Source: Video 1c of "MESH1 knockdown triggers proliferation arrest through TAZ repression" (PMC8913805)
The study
MESH1 is the human homolog of the bacterial enzyme SpoT, which takes part in bacterial stress responses, and is known as a cytosolic NADPH phosphatase. The authors lower MESH1 in human cancer cell lines with siRNAs or shRNAs and examine how the cells respond.

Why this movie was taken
It is one of three live-imaging movies (1a to 1c) that go with a cell-counting experiment. H1975 non-small cell lung cancer cells stably carry histone H2B-mCherry, which marks nuclei (red), and were transfected with either a non-targeting control siRNA or an siRNA against MESH1. The text does not say which siRNA each file shows; from the order, 1c is probably a MESH1 siRNA, but this is not certain. Single panel, red fluorescence only, Incucyte S3 imager. The paper gives one image every 8 h for 5 days after siRNA treatment; the printed clock runs from 0d 0h to 5d 0h. Scale bar 400 µm; field 1.21 x 1.29 mm.

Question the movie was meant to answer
How do the number and appearance of labelled nuclei in the field behave over five days under this siRNA treatment?

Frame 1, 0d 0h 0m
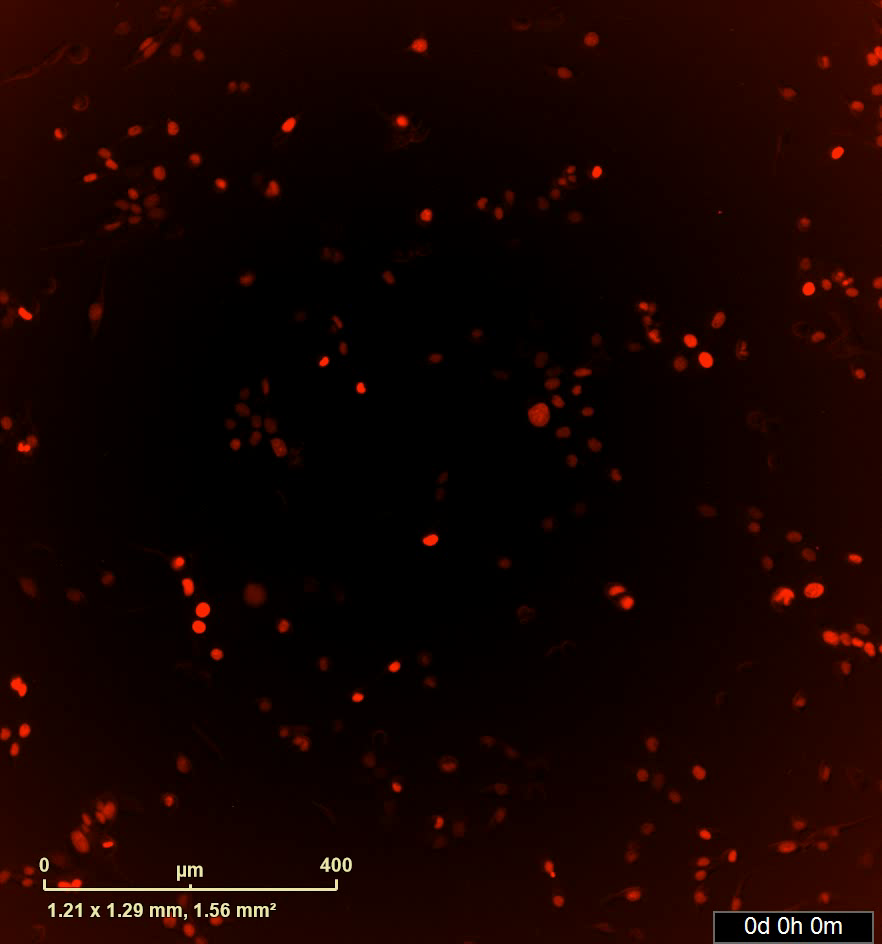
H1975 lung cancer cells grow here as an adherent, sparsely seeded population, and H2B-mCherry, a histone built into nucleosomes, marks each cell's chromatin. Healthy cells spread, copy their DNA and divide roughly every day or two, so nuclear number should climb and islands of daughters should fill the gaps. MESH1 removes phosphate from NADPH in the cytosol, drawing on the reducing power used for biosynthesis and antioxidant defence. If this is the MESH1 siRNA, the cells must first degrade its mRNA and then lose existing protein, so any effect should lag; the count will reflect the balance of division, death and detachment.

At the clock's start, perhaps two hundred labelled cells lie singly or in loose islands, with much bare substrate between them. Most nuclei are smooth ovals, consistent with interphase. Their brightness varies widely, probably mainly because reporter expression differs between cells, though compact bright nuclei could also be rounded, mitotic or dying cells. One nucleus, about 30 µm across and roughly twice its neighbours' width, suggests a polyploid cell. A few small, irregular bright bodies may be dying cells. These features form the baseline and cannot yet be attributed to the siRNA; uneven background makes faint nuclei harder to count.

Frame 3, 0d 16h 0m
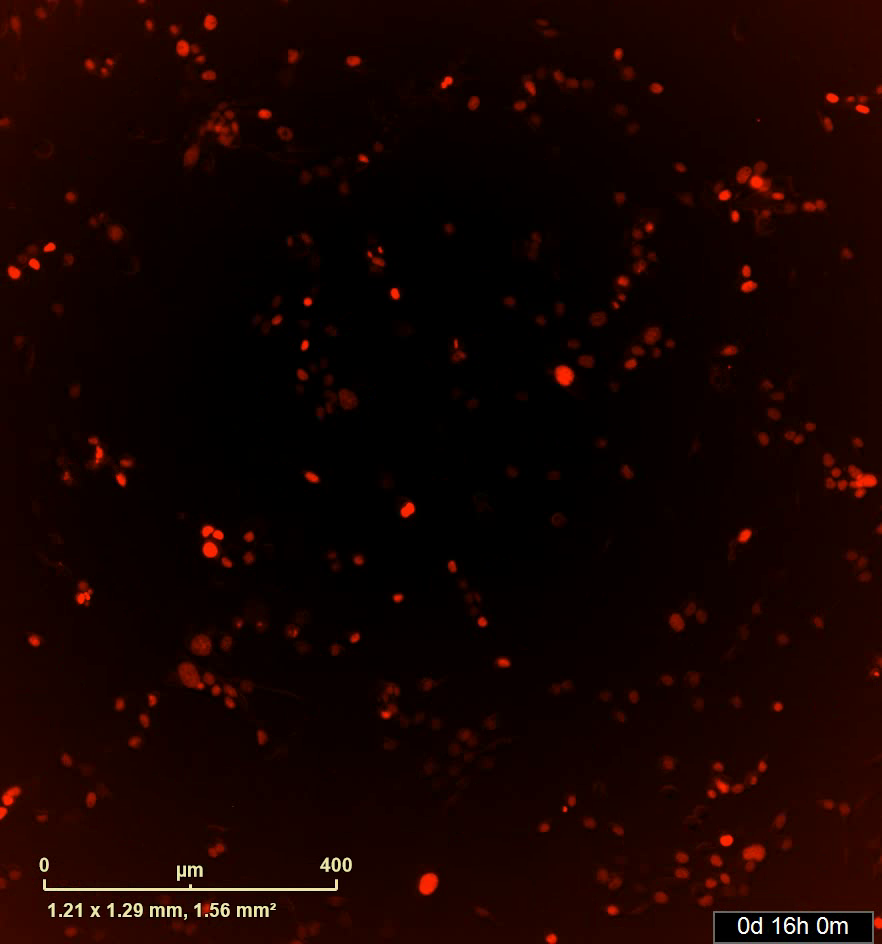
The H1975 cells are cycling and moving, and the population is already growing: labelled nuclei in view rise by about a quarter to a third in 16 h, from roughly 230 to 290, and the rise is similar within the area shared despite the field shift. At 8 h, a few closely paired, parallel bars of H2B-mCherry, some about 12 µm long and 18 µm apart, look like separating sister chromosome sets. By 16 h a bright nucleus near the middle of the field looks two-lobed, which could be touching daughters, overlapping cells or one lobed nucleus. Bare substrate remains. Loose islands rearrange, with neighbours changing places, as expected of motile epithelial cancer cells.

The giant nucleus stays undivided over 16 h. Its area shrinks by about a fifth while its H2B-mCherry brightens, so chromatin compaction probably contributes, though more reporter or a focus change could too. A few small, irregular bright bodies persist, possibly dying cells, without an obvious wave of fragmentation. If this is the MESH1 siRNA, remaining protein may still be masking its loss; a control would look much the same.

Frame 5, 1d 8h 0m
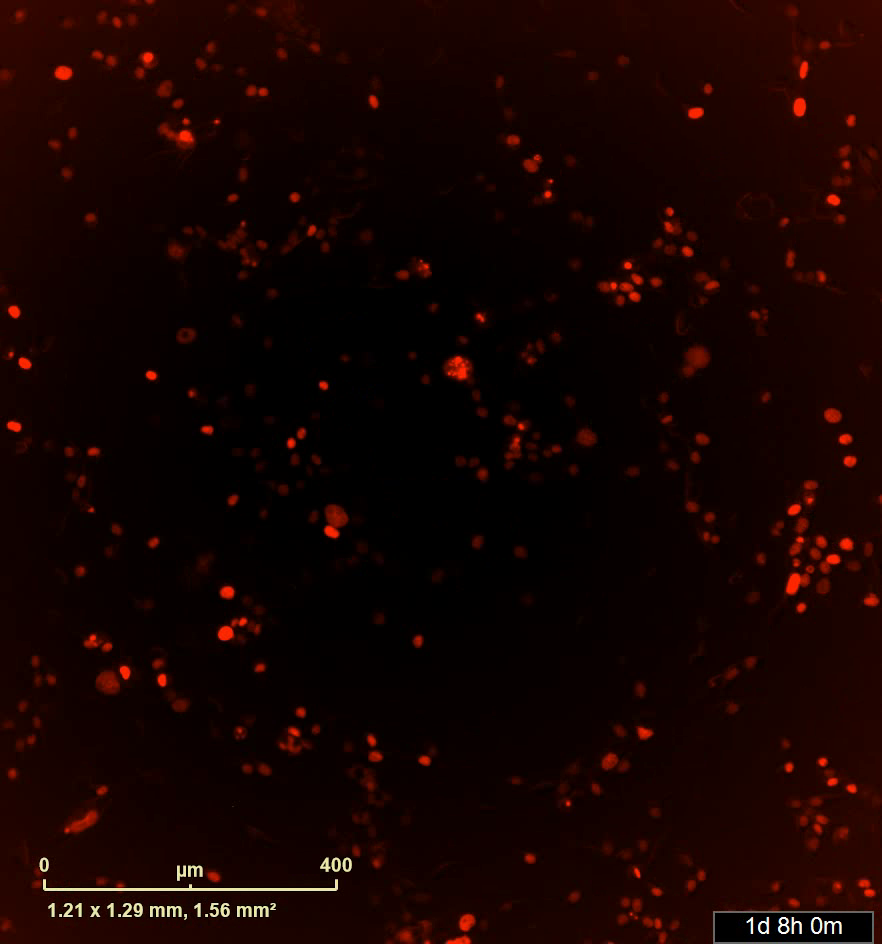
The H1975 population is growing steadily, not just modestly: by 1d 8h about 375 labelled nuclei are in view, some two-thirds more than at the start, so births clearly outpace losses. One giant, probably polyploid, cell appears to have tried to divide. At 1d 0h, the bright giant nucleus has given way to a dense bar of H2B-mCherry, about 35 µm long, inside a faint halo, as expected if its chromosomes lie on a metaphase plate in a rounded cell. The earlier brightening may therefore have been chromatin compacting before or during mitosis.

At 1d 8h, no such plate remains in that neighbourhood. A large chromatin body, about 34 µm across and packed with granules, now lies some distance away. It could be this cell after a failed division, leaving many micronuclei, or another cell dying by nuclear fragmentation; 8 h gaps and a shifting field leave the match unproven.

Granular or fragmented nuclei look somewhat more common, suggesting some death, but smooth interphase nuclei dominate and many gaps remain. Polyploid cells often missegregate chromosomes anyway, so this does not yet reveal MESH1 loss.

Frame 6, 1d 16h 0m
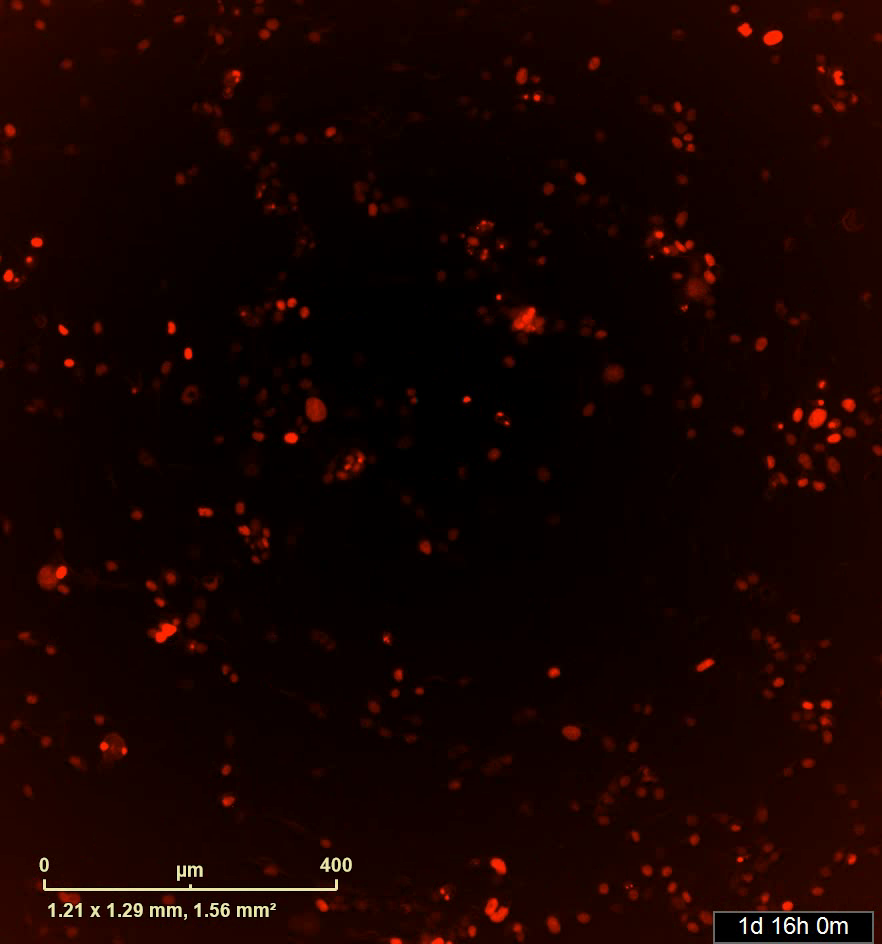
The H1975 population now seems close to balance, with fragmentation and clustering of nuclei more conspicuous but no clear gain in number. Several tight groups of small, bright, uneven H2B-mCherry bodies lie near the middle of the field. They fit either micronucleated cells after faulty mitosis or apoptotic nuclei breaking up. The lumpy body seen at 1d 8h cannot be followed with confidence: a spray of fragments and a denser, multilobed clump both lie near where it might be, and the clump could also be several overlapping cells.

In contrast, the large island on one side persists with mostly smooth, oval nuclei, now spaced farther apart, probably because its cells are spreading or migrating. Several large, faint nuclei also remain intact, so polyploid cells are not uniformly dying.

Waning MESH1 could add to this damage, but so could transfection stress or the line's own mitotic errors. The field has shifted again, so small changes in number are unreliable.

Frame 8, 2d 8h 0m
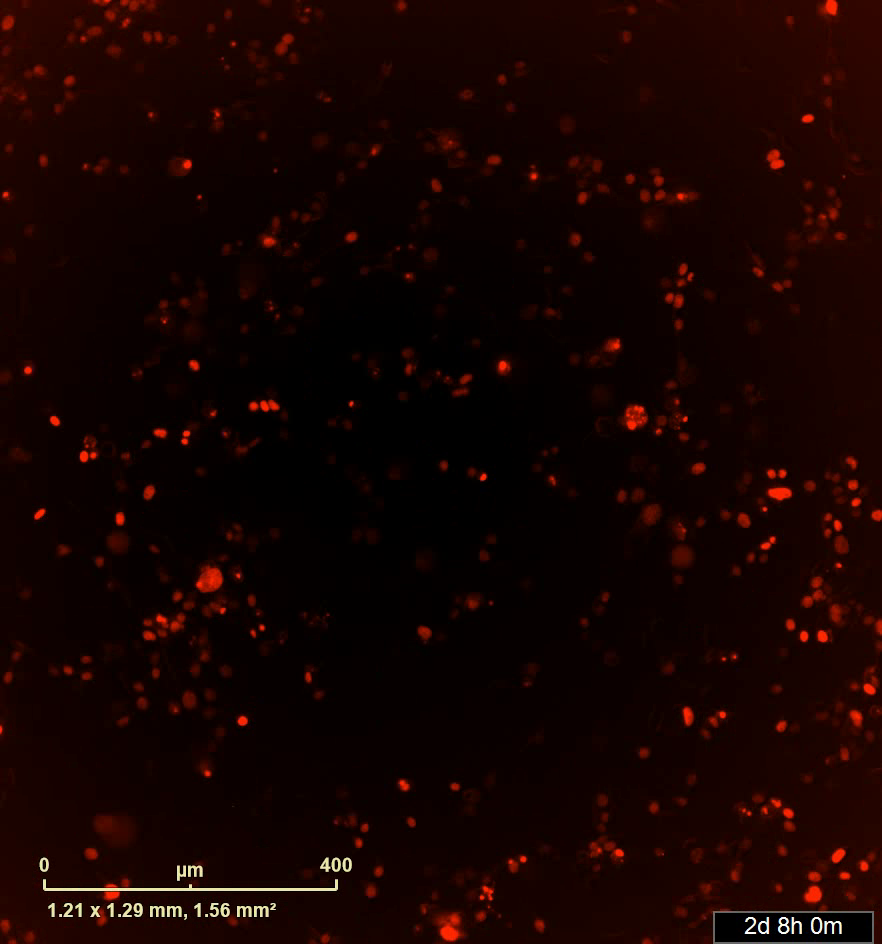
The H1975 population has about doubled since the start: by 2d 8h roughly 460 labelled bodies are in view against 230, and about 400 of these are of nuclear size, so births have outpaced losses until now. Two short parallel bars of H2B-mCherry near the middle look like separating chromosome sets, and several bright nuclei lie in close pairs. Part of the latest rise is not new cells: bodies under 11 µm wide, almost absent at first, now make up about a tenth, fitting nuclear fragments or micronuclei. One doubling in 56 h is slow beside companion movie 1a, probably the control, where nuclei more than triple.

Damage is clearest in one granular rosette, already present at 2d 0h and about 35 µm wide at 2d 8h, possibly the earlier multilobed clump. It fits micronucleation after failed mitosis or apoptotic fragmentation. A second oversized nucleus stays smooth through 2d 8h, with a small bright body against its edge, so large nuclei are not all failing. One intense bar about 35 µm long may be a polyploid cell's metaphase plate or a dense, elongated nucleus. MESH1 loss could favour slow cycling, but no widespread death is evident.

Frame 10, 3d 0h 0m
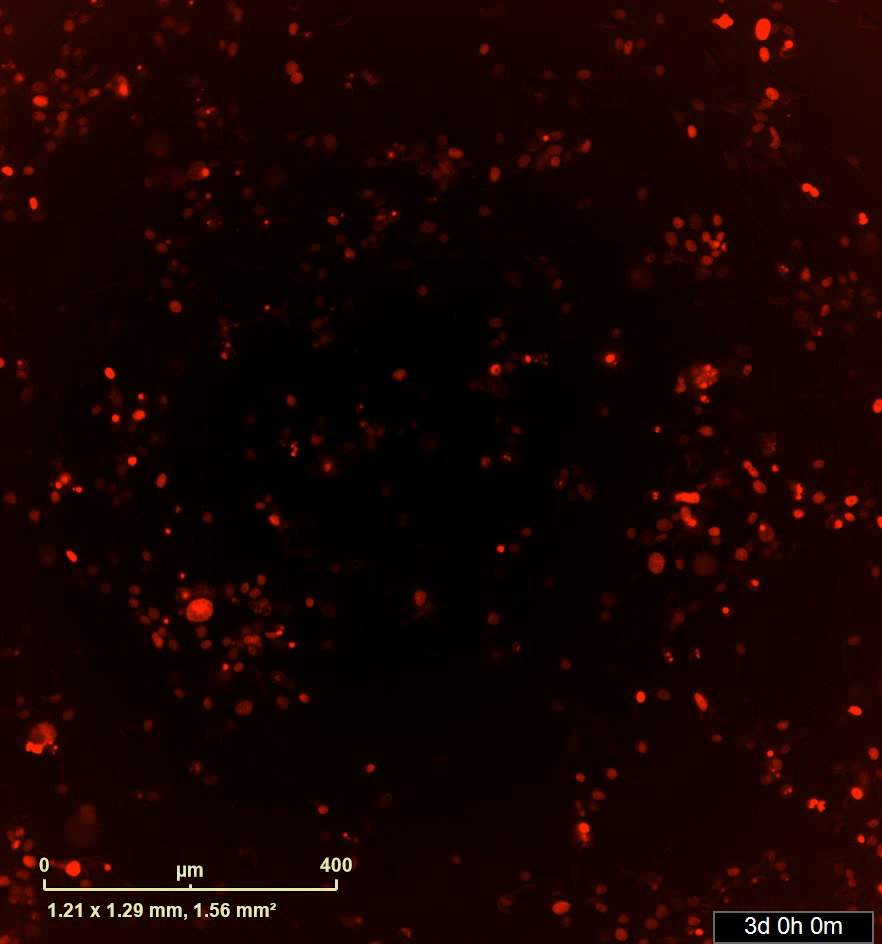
The H1975 population has stopped expanding: having doubled by 2d 8h, it holds at about 440 to 470 labelled bodies through 3d 0h, so births are now being offset by slow cycling or loss. A compact group of about a dozen mostly smooth nuclei, next to the granular rosette, has gathered where fewer were seen, by division, migration or both. Touching bright pairs could be new daughters.

The smooth oversized nucleus on the opposite side of the field remains an intact, bright oval nearly 40 µm long at 3d 0h, so a polyploid cell can survive here in interphase. The likely metaphase bar needs revising: a bright, elongated body of almost the same size and area is present at 2d 16h and again, lobed, at 3d 0h. If it is the same cell, it has kept this form for 16 h, too long for normal metaphase; it may be a dense or multilobed nucleus, or a stalled mitosis.

The rosette loosens but persists, fitting a micronucleated cell or attached apoptotic remains. A halt after two days would suit MESH1 protein running down, but this movie alone cannot show it.

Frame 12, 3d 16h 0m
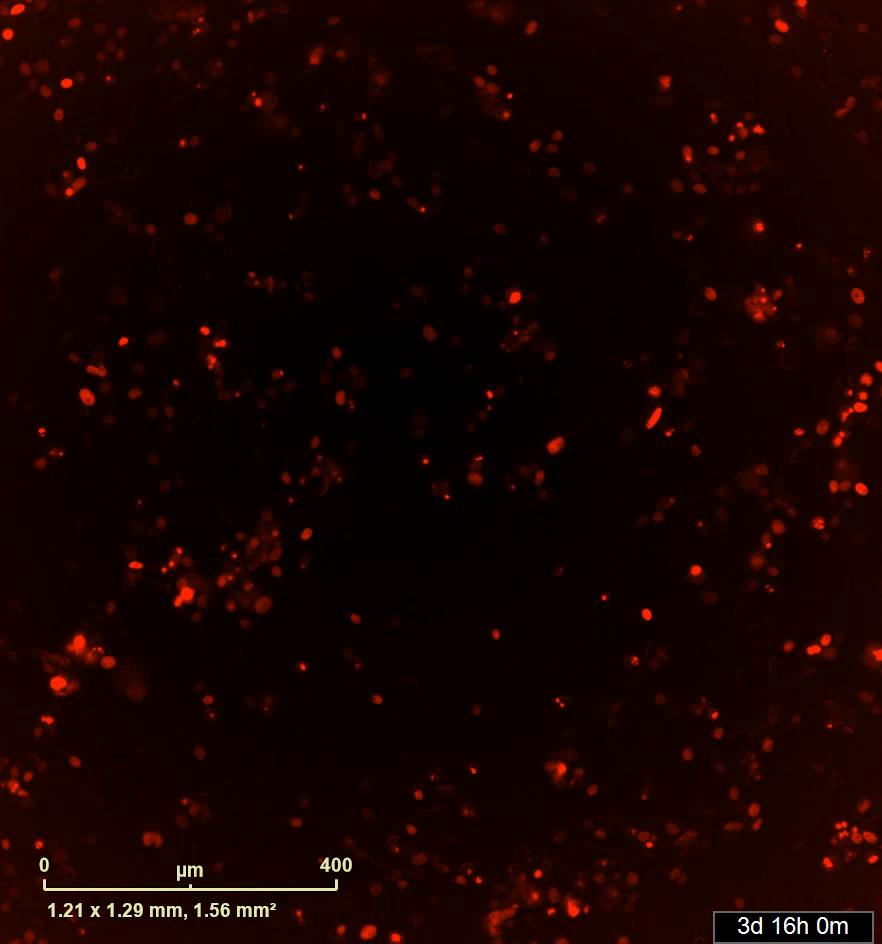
The H1975 population holds on its plateau through 3d 16h, with about 440 to 450 labelled bodies, so any births are still being offset by slow cycling or loss. Evidence for division is thin: at 3d 8h, two parallel bodies of H2B-mCherry in the upper middle could be separating chromosome sets, but at about 9 µm long they are small enough to be fragments. The compact group beside the rosette spreads apart as a group of similar size, so cells there are mainly migrating rather than expanding as a clone.

The smooth giant nucleus becomes tapered and irregular by 3d 8h. A smaller, intensely bright, lobed clump lies near its likely position at 3d 16h, about a third smaller in area than the nucleus was at 3d 0h. If they match, its chromatin has condensed, most simply as the nucleus of a dying cell shrinks, or through an abnormal mitosis, but the shifting field leaves this uncertain.

The granular rosette survives another 16 h, more loosely packed, which somewhat favours a micronucleated cell over rapid apoptotic breakup, though apoptotic remains can stay attached. Stalled expansion would suit MESH1 loss, but slow growth alone cannot separate that from transfection stress.

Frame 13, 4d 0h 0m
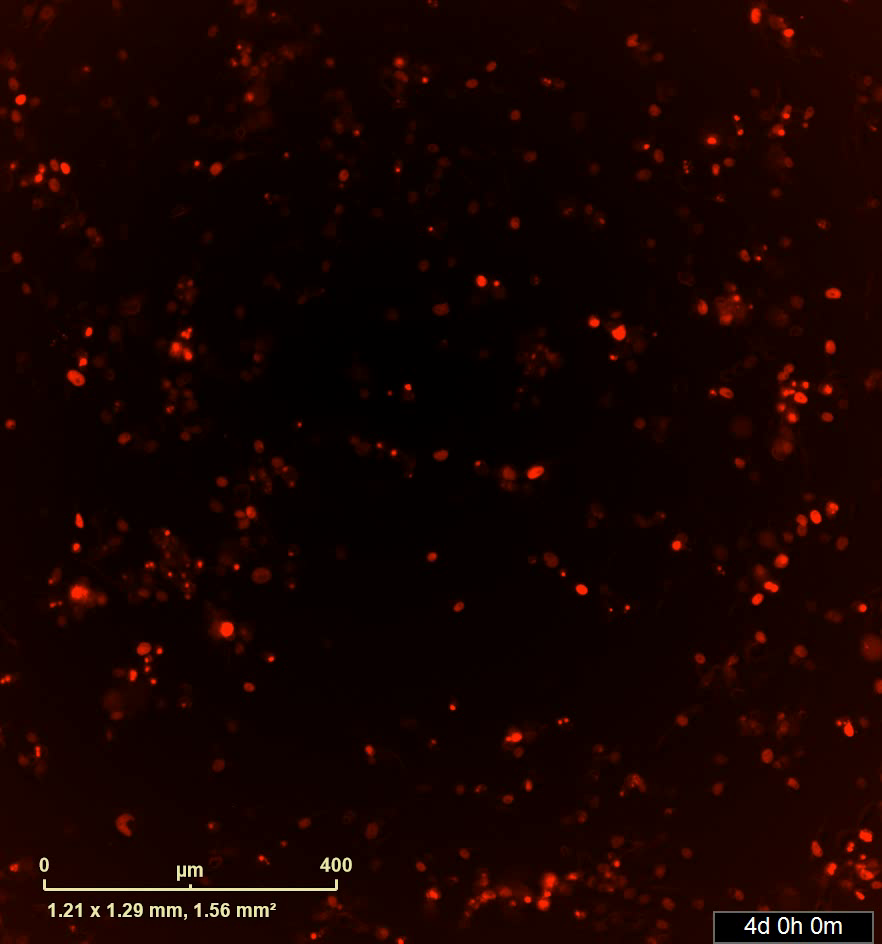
The H1975 population still fails to expand at day four. Nuclear number looks similar and much substrate stays bare, so losses or slow cycling are probably still offsetting births; no clear pair of separating chromosome sets is visible.

Damage is most evident on the left, where the crowded granular cluster has spread into a looser scatter of small H2B-mCherry bodies. Apoptotic debris dispersing would fit, as would micronucleated cells moving apart. Very bright, compact bodies with hazy surrounds persist nearby, probably condensed chromatin in rounded or dying cells, but they cannot be matched one to one. A large, smooth nucleus beside the scatter appears to survive, so the injury is uneven.

The long-lived rosette is now more diffuse, with fewer sharp granules. If focus has not changed, its chromatin may finally be breaking down, weakening my earlier lean toward a stable micronucleated cell. This steady attrition would suit MESH1 loss but does not identify the siRNA.

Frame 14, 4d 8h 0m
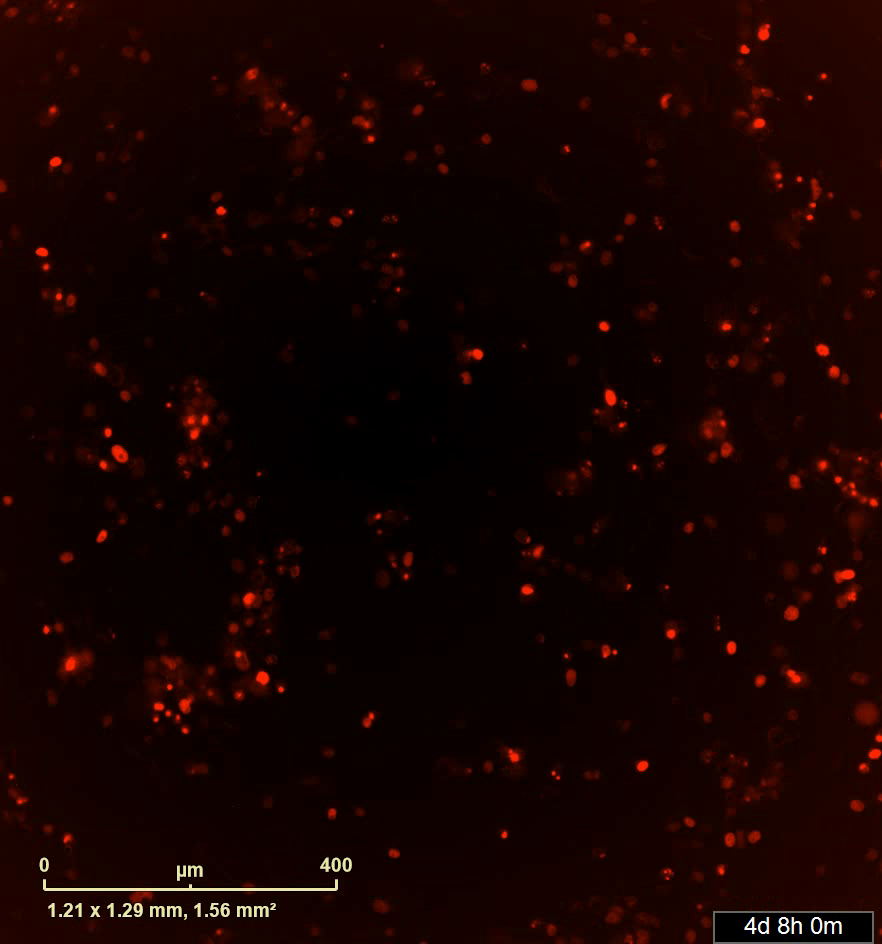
The H1975 population is now shrinking slightly: about 390 labelled bodies are in view against 450 eight hours earlier. The field shift has carried a dense group past the lower edge, but nuclear-size bodies also fall by roughly a tenth in the area followed throughout, so some nuclei have probably been lost through death and detachment. No clear pair of separating chromosome sets appears, and bare substrate stays open.

Surviving cells keep moving. On the right, the chain of smooth, bright nuclei loosens into scattered nuclei, probably by migration. The large, faint nucleus near that edge persists, as do two very bright bodies on the left, so their H2B-mCherry-labelled chromatin is not all breaking down quickly.

On the left, the granular scatter now forms a compact cluster of small bright bodies over a diffuse haze. This weakens my earlier idea of simply dispersing debris; dying cells may be clumping, or micronucleated cells crowding together. The rosette is probably a displaced, diffuse patch with few granules left, though the match is not secure. Loss with little renewal fits MESH1 depletion, but the siRNA remains unproven.

